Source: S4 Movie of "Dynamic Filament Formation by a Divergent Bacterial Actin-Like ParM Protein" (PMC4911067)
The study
The authors put parts of the pSK41 plasmid-partitioning system into a foreign, rod-shaped host, E. coli, and use fluorescence microscopy to study the filaments ParM forms in living cells. The system has three parts: ParM, the DNA-binding protein ParR, and parC, the DNA repeats that ParR binds.

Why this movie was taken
It is a selective photobleaching experiment on E. coli DH5α cells carrying two plasmids, pSK9026 (makes ParM-YFP) and pSK7780 (carries parC and makes ParR). A companion movie shows cells with ParM-YFP alone. Green is ParM-YFP. Cells in mid-logarithmic growth were placed on an agarose pad and imaged by confocal microscopy (63x oil lens, 488 nm laser at 4% power). A chosen region was bleached with five laser lines at full power; in the matching figure the first image is before bleaching. Single panel, one image every 7.6 s for about 3 min; the printed clock, in seconds, runs from 0.0 to 174.8. No scale bar is visible in the frames supplied.

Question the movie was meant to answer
What happens to ParM-YFP fluorescence, in the bleached region and in the rest of the filament, over the minutes after bleaching when ParR and parC are present?

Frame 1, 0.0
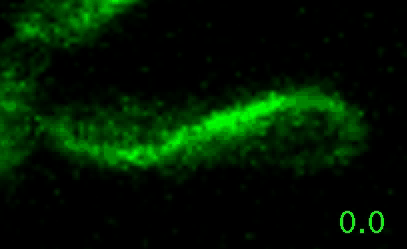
ParM is an actin-like ATPase whose subunits assemble into filaments that help distribute plasmid copies to daughter cells. ParR bound to the parC repeats forms the partition complex. In the related R1 plasmid system, this complex captures filament ends and favours growth there, so that elongation pushes plasmids apart. Here ParM-YFP polymerises in E. coli with ParR and parC supplied on a second plasmid. Only ParM is labelled, so the plasmids and any contact they make with the polymer are invisible.

At clock 0.0 the cell holds much of its ParM-YFP in one long, continuous structure that runs most of the cell's length, crosses from one side to the other and bends along the envelope at a pole. It is probably a bundle, since a single filament lies far below the resolution of light microscopy, and its brighter middle may contain more overlapping filaments. The fainter haze filling the cell outline fits unassembled ParM or short polymers. No gap interrupts the structure, consistent with the pre-bleach state.

Bleaching will mark ParM subunits in place without removing them. Signal returning to the bleached region would mean that fluorescent ParM enters by subunit exchange, new growth or filament movement; a lasting dark segment would suggest stable polymer.

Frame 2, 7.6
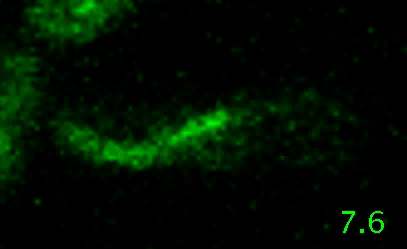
The bleach has darkened the ParM-YFP in roughly half of the cell. The polymer along the bent polar end and part of the bright middle has lost nearly all its signal, while the rest still forms a continuous structure that ends abruptly at the bleach border. The dark ParM is probably still assembled there, because the laser destroys fluorophores rather than filaments, but this label can no longer show it.

The sharp border means that labelled subunits in the polymer have not mixed appreciably along its length by this first post-bleach image. Free proteins of this size usually cross an E. coli cell within seconds or less, so most ParM in the structure is held in place.

The haze beside the surviving segment has also thinned, as expected if a shared soluble pool passed through the beam. The surviving segment is dimmer too, perhaps from stray bleaching, a small focus shift or early exchange with bleached subunits. No recovery can be judged yet.

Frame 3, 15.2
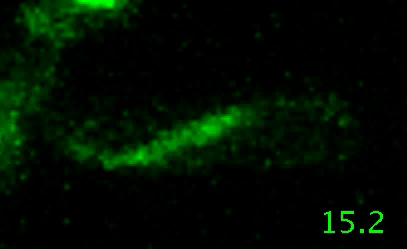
The surviving labelled ParM bundle has changed shape and probably shifted within the cell, while the bleached polymer has not recovered. At clock 7.6 it curved up into the unbleached pole. Now it runs as a straighter diagonal from one side of the cell to the other, with only a weak, patchy remnant toward that pole. Its bright end reaches a little farther into the bleached half, fading gradually rather than stopping abruptly.

Loss at one end with a small advance at the other would fit the bundle sliding or relaxing its bend, or ParM subunits leaving at the pole and adding at the border. With no mark inside the bright segment, these cannot be separated. A focus change could also hide the polar part, and signal in neighbouring cells has shifted too.

The bleached half shows only sparse haze, with no continuous labelled structure. So 7.6 s of exchange with soluble ParM-YFP has not visibly relabelled the polymer there.

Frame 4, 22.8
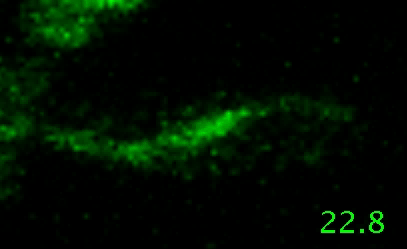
The labelled ParM bundle again reaches into the unbleached pole, joining its bright middle in one shallow curve. This weakens the earlier suggestion that subunits had left at that end: reassembly of so long a stretch within 7.6 s is possible, but a flexible bundle moving back into the focal plane is simpler, especially as neighbouring cells also changed. The bright end at the bleach border has edged about 5% of the bundle's length into the bleached half since clock 7.6. ParM adding there or the bundle sliding could do this, but so small a step could also come from flexing.

In the bleached half, faint ParM-YFP now forms a thin, broken arc from the bright segment along one side of the cell toward the pole, roughly where the polymer ran before bleaching. It need not be relabelling: a weaker trace along this path was already present at clock 7.6, and the total signal in the bleached half has not risen since 15.2. Residual unbleached ParM in a bundle coming into better focus is the simpler reading. Subunit exchange, or new filaments along the old ones, would have to make the arc persist and brighten.

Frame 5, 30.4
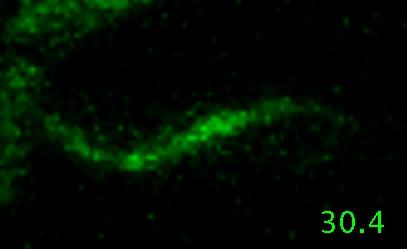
Fluorescent ParM now occupies more of the bleached half, and the gain is greatest next to the bleach border. A continuous, moderately bright stretch extends from the bright middle along the path the polymer followed before bleaching, where there was only a faint, broken arc at clock 22.8. Farther toward the bleached pole the arc remains thin and has not clearly brightened.

The bright core and the bend in the unbleached half have hardly moved along the cell, so sliding of the whole bundle is a poor explanation. More likely, labelled ParM is adding to filaments near the border, or individual filaments are sliding past one another within the bundle. Even exchange with a well-mixed soluble pool should relabel the whole bleached stretch more uniformly. The bundle also looks sharper and curves more steeply into the unbleached pole, so better focus may account for some of the gain. This makes early recovery more credible, though it still needs to persist.

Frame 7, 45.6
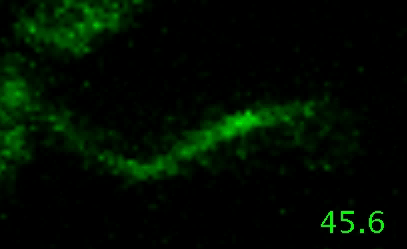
ParM in the bleached half has gained more label, most of it beside the border, about 38 s after the first post-bleach image, so this partial recovery now looks real. The continuous stretch from the bright core has persisted, brightened and reached somewhat nearer the bleached pole. Since clock 30.4 the bleached half as a whole has brightened by nearly half while the unbleached half has dimmed by about a quarter, a shift that dimming alone cannot produce. Neighbouring cells brightened in the last step, so better focus probably adds to the gain. Beyond the stretch, the thin arc has faded into patchy haze, so the far polymer remains largely unlabelled.

The brightest part of the core has also moved toward the bleached half, by about 6% of the bundle's length and mostly after clock 38.0, while the haze still ends at about the same place at that pole. I earlier called sliding a poor explanation; this shift reopens it. The bend moved less than the core, so a rigid bundle sliding as one piece is unlikely. Filaments sliding within the bundle, or local gain and loss of labelled subunits, would fit better.

The arm in the unbleached pole has dimmed, which could mean ParM is redistributing, but it faded and returned before.

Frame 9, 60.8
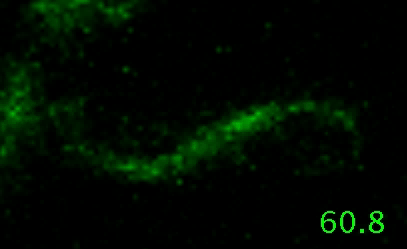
Labelled ParM now reaches the far end of the bleached half, tracing a thin, slightly broken arc that bends around the pole much as the polymer did before bleaching. The polar bundle therefore probably stayed assembled, or regrew along the same path, and is gaining fluorescent subunits about 53 s after the first post-bleach image. The arc is still far dimmer than the core, so most ParM there probably remains bleached.

The gain was not steady: at clock 53.2 the stretch beyond the border had faded to scattered spots. An earlier polar arc also came and went, so focus probably governs how much shows, and this one must persist too.

The core has dimmed but not moved farther toward the bleached pole, so continued sliding of the bundle is not supported. Subunit exchange or new growth fits better. The core's loss could reflect labelled ParM leaving to mix with bleached ParM, but a neighbouring cell dimmed as well, so focus or imaging bleaching may contribute.

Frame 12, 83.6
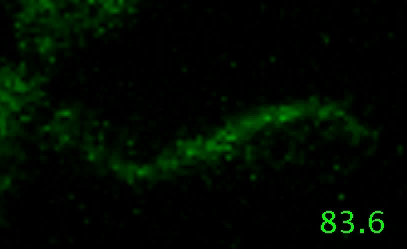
Labelled ParM is now spread more evenly along the bundle, as expected if subunits are being exchanged between its bleached and unbleached parts. About 76 s after the first post-bleach image, a nearly continuous band runs from the middle through the bleached half and bends into that pole. The stretch beyond the old core is brighter than at clock 60.8, while the core and the unbleached bend are dimmer, so the two halves differ much less.

The polar arc broke into weak patches at clocks 68.4 and 76.0, and most of the gain came in the last step, so focus probably still affects how much shows. Its repeated return along the same path nevertheless strengthens the case for recovery.

The brightest part has also moved toward the bleached pole, but the opposite bend did not follow, arguing against the bundle sliding as a rigid piece. Subunit turnover fits better, though filaments sliding past one another remain possible. Imaging bleaching may add to the core's loss. Without the ParM-only comparison, none of this can be credited to ParR and parC.

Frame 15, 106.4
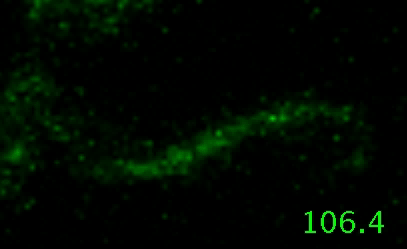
Fluorescent ParM stays in the bleached half about 99 s after the first post-bleach image, so the relabelling has lasted, but it has not clearly progressed. A continuous labelled bundle runs through both halves across this interval. Its extension around the bleached pole is now a broken end with a separate faint patch farther round, too weak to tell polymer from haze.

The brightest part did not keep moving toward the bleached pole. At clock 91.2 it spanned the middle and the bleached half; by 98.8 the unbleached bend had brightened, and now the stretch from that bend to the middle is strongest. Where the bundle looks brightest is therefore a poor guide to sliding, because focus and flexing change it. The redistribution does not rest on that peak: the bleached half has held about 35-41% of the cell's label since clock 83.6, against 17% just after the bleach and 37% before it. The two halves are thus close to their original balance, as expected if ParM subunits turn over in a bundle that largely keeps its path.

Both halves are far dimmer than before bleaching. Neighbouring cells dimmed too, so imaging bleaching or focus hides any rise in absolute brightness.

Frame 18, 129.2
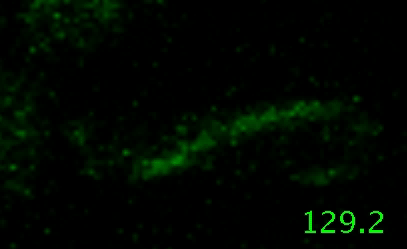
Labelled ParM is now probably in polymer on the far side of the bleached pole. The faint patch I could not tell from haze at clock 106.4 persisted and by 121.6 had become a streak along the opposite side of the cell, reaching back toward mid-cell, with at least twice the signal that side had before. It has since dimmed but not lengthened further. A weak, broken signal around the pole suggests that it is the hooked end of the same bundle, though a separate bundle is possible.

Along the main bundle, the bleached half is now about as bright as the middle, so the relabelling has held and the contrast left by the bleach has largely gone.

The arm in the unbleached half has meanwhile lost about half its signal, leaving only scattered patches toward that pole, while neighbouring cells dimmed little. General bleaching is therefore a poor explanation for this loss. Loss there with gain at the hook could mean that the bundle is sliding around the bleached pole, or that ParM is being lost at one end and added at the other. Subunit turnover in place explains the evened label but not this exchange of ends. A tilt that drops one end out of focus and raises the other would look the same, and the arm has faded and returned before, so the loss must last.

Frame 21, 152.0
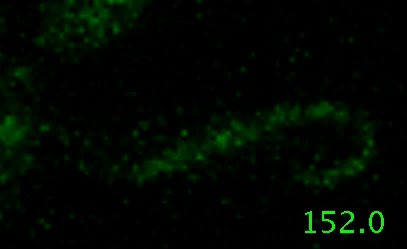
Fluorescent ParM now lines most of the bleached pole, and the polymer there is most simply one hooked bundle. The main bundle bends round the pole through a thin, nearly continuous arc into the streak on the opposite side, which favours the hook over the separate bundle I left open at clock 129.2. Signal around the pole has nearly doubled since then although the cell as a whole has dimmed slightly. The join was incomplete at clock 136.8 and faint and scattered at 144.4, so it may owe more to the hook coming into focus than to new assembly.

The hook's tip has not advanced toward mid-cell, which gives no support to continued sliding or growth at that end. The outer arm toward the unbleached pole has stayed weak, and it has dimmed further although neighbouring cells have not. Its loss is thus lasting longer than its earlier fades, which fits ParM leaving that end or the bundle being drawn away from that pole, unless the cell or bundle has tilted.

About 144 s after the first post-bleach image, label is fairly even along the main bundle, still best explained by subunit turnover. The main bundle is dimmer overall, probably from imaging bleaching or focus, so further exchange could be hidden.

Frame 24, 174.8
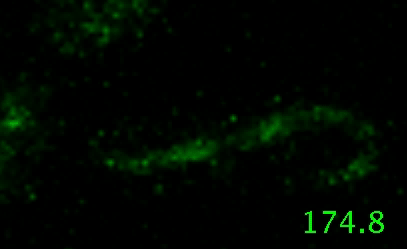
ParM in the bleached half remains labelled to the end of the movie, about 167 s after the first post-bleach image. Its stretch beside the middle is now nearly as bright as the unbleached part, while the polar hook is dimmer. The bleached half now holds about half of the cell's label, compared with 37% before bleaching. Subunit turnover in place would restore the original balance but not exceed it, so the bundle has probably also shifted some of its ParM toward the bleached pole, or tilted into focus there.

The arm in the unbleached half again reaches farther toward its pole than at clock 152.0, but only its inner part has returned. The outer part has been nearly dark since clock 136.8 and is now about one-seventh as bright as neighbouring cells, which it matched or exceeded in most images until 98.8. This favours a lasting loss or withdrawal there over the earlier flicker, though a tilt remains possible. The hook's tip has drawn back a little, after almost fading at clock 159.6, so movement is not steadily one way.

The bundle is very thin near mid-cell in this last image, deeper than the weaker thinning seen there at clock 129.2, so severing cannot be claimed from one frame. Exchange, new filament growth and filaments sliding within the bundle remain unseparated.

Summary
ParM subunits assemble into filaments that here form a long, probably bundled structure spanning the E. coli cell (clock 0.0). Bleaching marked about 40% of it by destroying YFP fluorescence, probably leaving most ParM assembled. At 7.6 s the border was sharp, so bound subunits had not mixed along the polymer. The faint arc in the bleached half at 22.8 s was no net gain, but by 30.4 s label was clearer beside the border and by 45.6 s the bleached half as a whole had brightened. Label traced the polymer's path to the bleached pole at 60.8 s and was spread more evenly by 83.6 s. From about 114 s a labelled hook appeared beyond that pole, while the outer arm in the unbleached half faded and did not return. The cell dimmed overall, as did its neighbours, so imaging bleaching or focus contributed. Subunit turnover best explains the relabelling, but the opposite changes at the two ends suggest that the bundle also slid, or lost ParM at one end and gained it at the other, unless it tilted.

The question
With ParR and parC present, ParM-YFP fluorescence returns to the bleached region within tens of seconds, first beside the border (30.4-45.6 s) and then along the path to the pole (60.8-83.6 s). The bleached half held about 37% of the cell's label before bleaching, 17% just after, 35% at 60.8 s, 41% at 83.6 s and 50% at 174.8 s. The recovery is in this share: absolute brightness in the bleached half rises only from about 22% to 26% of its pre-bleach value, with a peak of 35% at 45.6 s, while the rest of the bundle loses three-quarters of its remaining signal. General dimming therefore prevents a reliable rate or recovered fraction.

In the companion movie of ParM-YFP alone (S3), bleached stretches stay dark for over three minutes and the bleach border does not move, so the return here is not a by-product of imaging. Other companion movies, described by their captions as static without ParR (S6) or without parC (S7), keep their polymer pattern better over four minutes than cells with both (S1). Together these support a requirement for ParR with parC, but the present movie shows one cell and cannot separate exchange from new growth or sliding.

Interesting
1. Label returned first beside the bleach border, and the border itself crept about 12% of the bundle's length into the bleached half by 60.8 s, while that pole stayed in place. Labelled ParM may be recaptured locally, or overlapping filaments may slide past one another. Confidence is moderate for the advance, low for its cause. Bleaching a narrow mid-bundle stripe, with faster three-dimensional imaging, would show whether it fills from its edges, fills uniformly or moves.

2. The bundle largely kept its path along the middle while its label redistributed, and it appears to hook around the bleached pole. Existing filaments may guide new ones, and the envelope may bend a bundle longer than the cell. Confidence is moderate for the persistent path, lower for one continuous hook, since faint signal was already there before bleaching. Super-resolution imaging or cryo-electron tomography could test this.

3. The hook appeared as the outer arm at the opposite pole was fading, and by the end that arm was about one-seventh as bright as neighbouring cells, having been similar to them earlier. Sliding or loss at one end with gain at the other would both fit, and so would a tilt. Confidence is moderate that the arm's loss lasted, low for the cause. Z-stacks with labelled parC plasmids could track the ends and show whether plasmids sit there.

